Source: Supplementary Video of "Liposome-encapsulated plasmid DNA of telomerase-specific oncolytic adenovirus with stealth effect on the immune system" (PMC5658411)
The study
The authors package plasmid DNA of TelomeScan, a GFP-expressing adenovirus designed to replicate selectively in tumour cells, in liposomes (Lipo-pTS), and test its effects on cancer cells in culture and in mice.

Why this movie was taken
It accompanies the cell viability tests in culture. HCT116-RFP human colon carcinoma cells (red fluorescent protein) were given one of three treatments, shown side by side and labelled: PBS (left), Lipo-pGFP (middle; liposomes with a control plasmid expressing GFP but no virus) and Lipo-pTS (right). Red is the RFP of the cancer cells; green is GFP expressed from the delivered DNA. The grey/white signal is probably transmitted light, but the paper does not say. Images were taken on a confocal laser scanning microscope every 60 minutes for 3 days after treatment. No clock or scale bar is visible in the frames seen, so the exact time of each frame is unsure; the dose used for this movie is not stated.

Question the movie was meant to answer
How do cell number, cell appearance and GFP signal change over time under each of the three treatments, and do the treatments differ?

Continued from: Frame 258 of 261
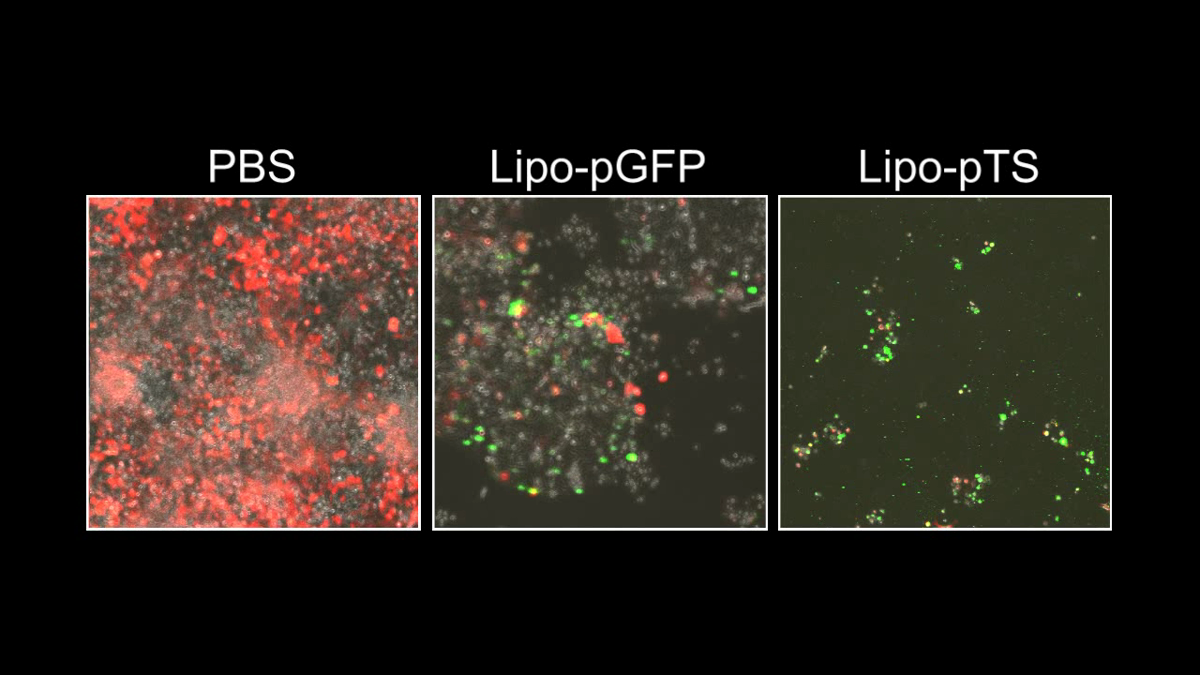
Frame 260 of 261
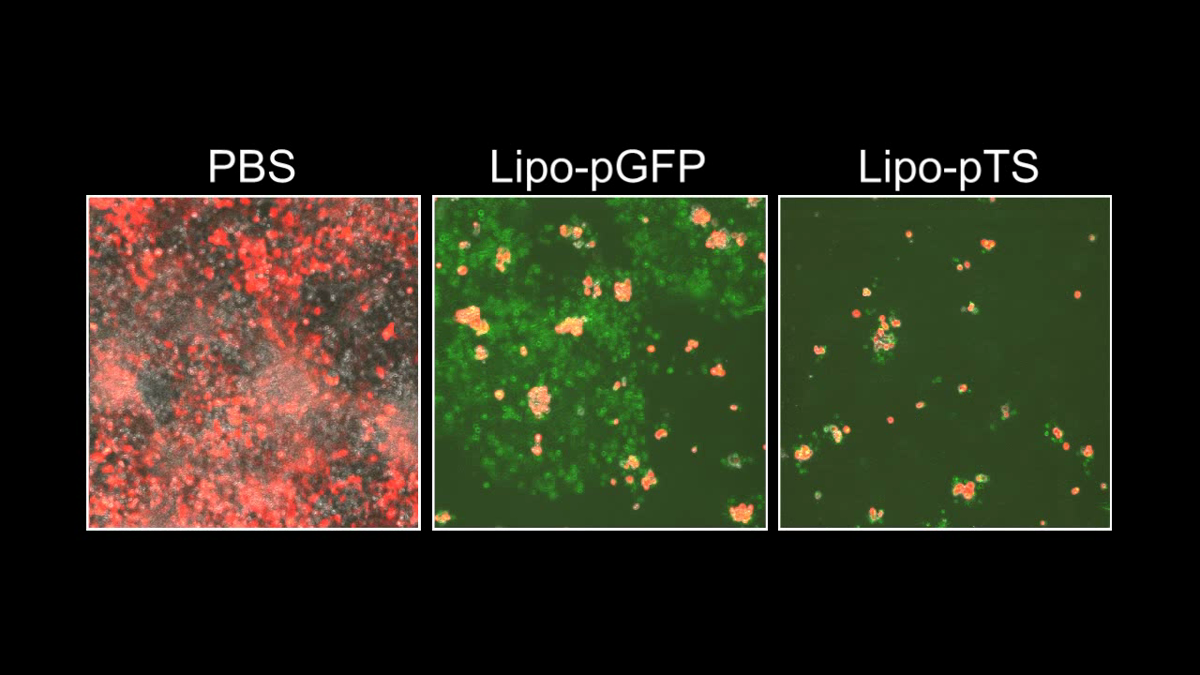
The abrupt change in both liposome arms is not a cell response: within one frame, dispersed cells cannot regather into compact RFP-positive clusters and nearly all lose bright GFP. Both panels return to their starting images, since the clusters match the baseline in position and form. The diffuse GFP-like haze follows where all cells lay in the preceding image rather than which of them were GFP-positive, so it is best read as residue of that image, not new expression or viral spread.

The overlay helps the comparison. The large Lipo-pGFP colonies grew well beyond their founding clusters, filling the spaces between them with cells, but most of its small clusters outside the colonies did not. Lipo-pTS cells, which began only as small clusters, ended close to where they began, broken into smaller, looser groups with less RFP. That supports arrested growth with slow loss, but not an arrest specific to the virus; the weaker RFP could reflect failing cells or focus drift.

The PBS cells do not reset. Their sheet stays closed, and one RFP-bright cell near its edge changes from a block to a triangle, so cells there are still reshaping.

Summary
HCT116-RFP colon cancer cells grow as cohesive islands that enlarge by division and merge as their margins meet. Frame numbers cannot safely be turned into hours: the file holds about 134 different images, more than an hourly series over 3 days would give, and spreading the frames over 72 h would make PBS cells double implausibly fast. All arms begin as small RFP-positive clusters (frame 2). In the liposome panels, frame 1 is probably a misplaced final image.

By frame 36, most cells in both liposome arms express delivered DNA as GFP, while PBS cells remain GFP-negative. PBS islands are large and joining by frame 69, nearly confluent by frame 133 and closed by frame 166. Large Lipo-pGFP colonies expand more slowly, merge by frame 200 and are mostly GFP-poor by frame 233, while its small clusters stall and lose both reporters. Lipo-pTS cells divide a little at first (frames 2 to 36), then stall, slowly lose cells and RFP, and retain scattered GFP. RFP-positive fragments around one Lipo-pTS cluster (by frame 36) suggest cell break-up. Frame 260 resets both liposome panels.

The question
The treatments differ clearly, but the movie only partly explains why. PBS cells multiply into a crowded sheet with patchy RFP and no GFP (frames 69, 133, 233). Lipo-pGFP cells gain GFP, then form growing colonies in which GFP-positive cells become sparse (frames 69 to 233). Lipo-pTS cells gain GFP but stay few, compact and nearly in place. The whole-field difference between the liposome arms is not clean evidence of a viral effect, because Lipo-pTS began with small clusters only: among clusters of similar starting size, area by frame 69 had grown about 1.2-fold in both liposome arms and about sixfold under PBS. A cost of liposomes or delivered DNA to small clusters is therefore well supported; an added effect of the virus is possible but not separable here. Viral replication, lysis and spread are not shown, and unequal seeding, unknown dose, focus and a single field per arm limit the comparison.

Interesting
First, Lipo-pTS clusters keep GFP on about a third of their cell area to the end, whereas similar-sized Lipo-pGFP clusters at the lower side of the field lose essentially all RFP and GFP by frame 200. Replicating viral genomes might sustain expression, or the control cells may simply have died sooner. The difference is fairly sure, its cause uncertain. Test a replication-defective TelomeScan plasmid, measuring viral genomes, infectious progeny, DNA synthesis and caspase activity.

Second, large Lipo-pGFP colonies lose GFP first in their interiors while bright cells persist at the margins. This could reflect plasmid dilution, silencing, selective loss of strong expressers, or piling that hides cells. The pattern is fairly sure, its cause uncertain. Track lineages in three dimensions and measure plasmid copies per cell.

Third, small Lipo-pGFP clusters stall while large colonies grow, yet even single cells or pairs multiply under PBS. Neighbour contact or shared survival signals may protect cells, or small clusters may receive more liposomes per cell. The pattern is fairly sure for this field. Seed defined cluster sizes with labelled liposomes and empty-liposome controls, then measure uptake and growth.

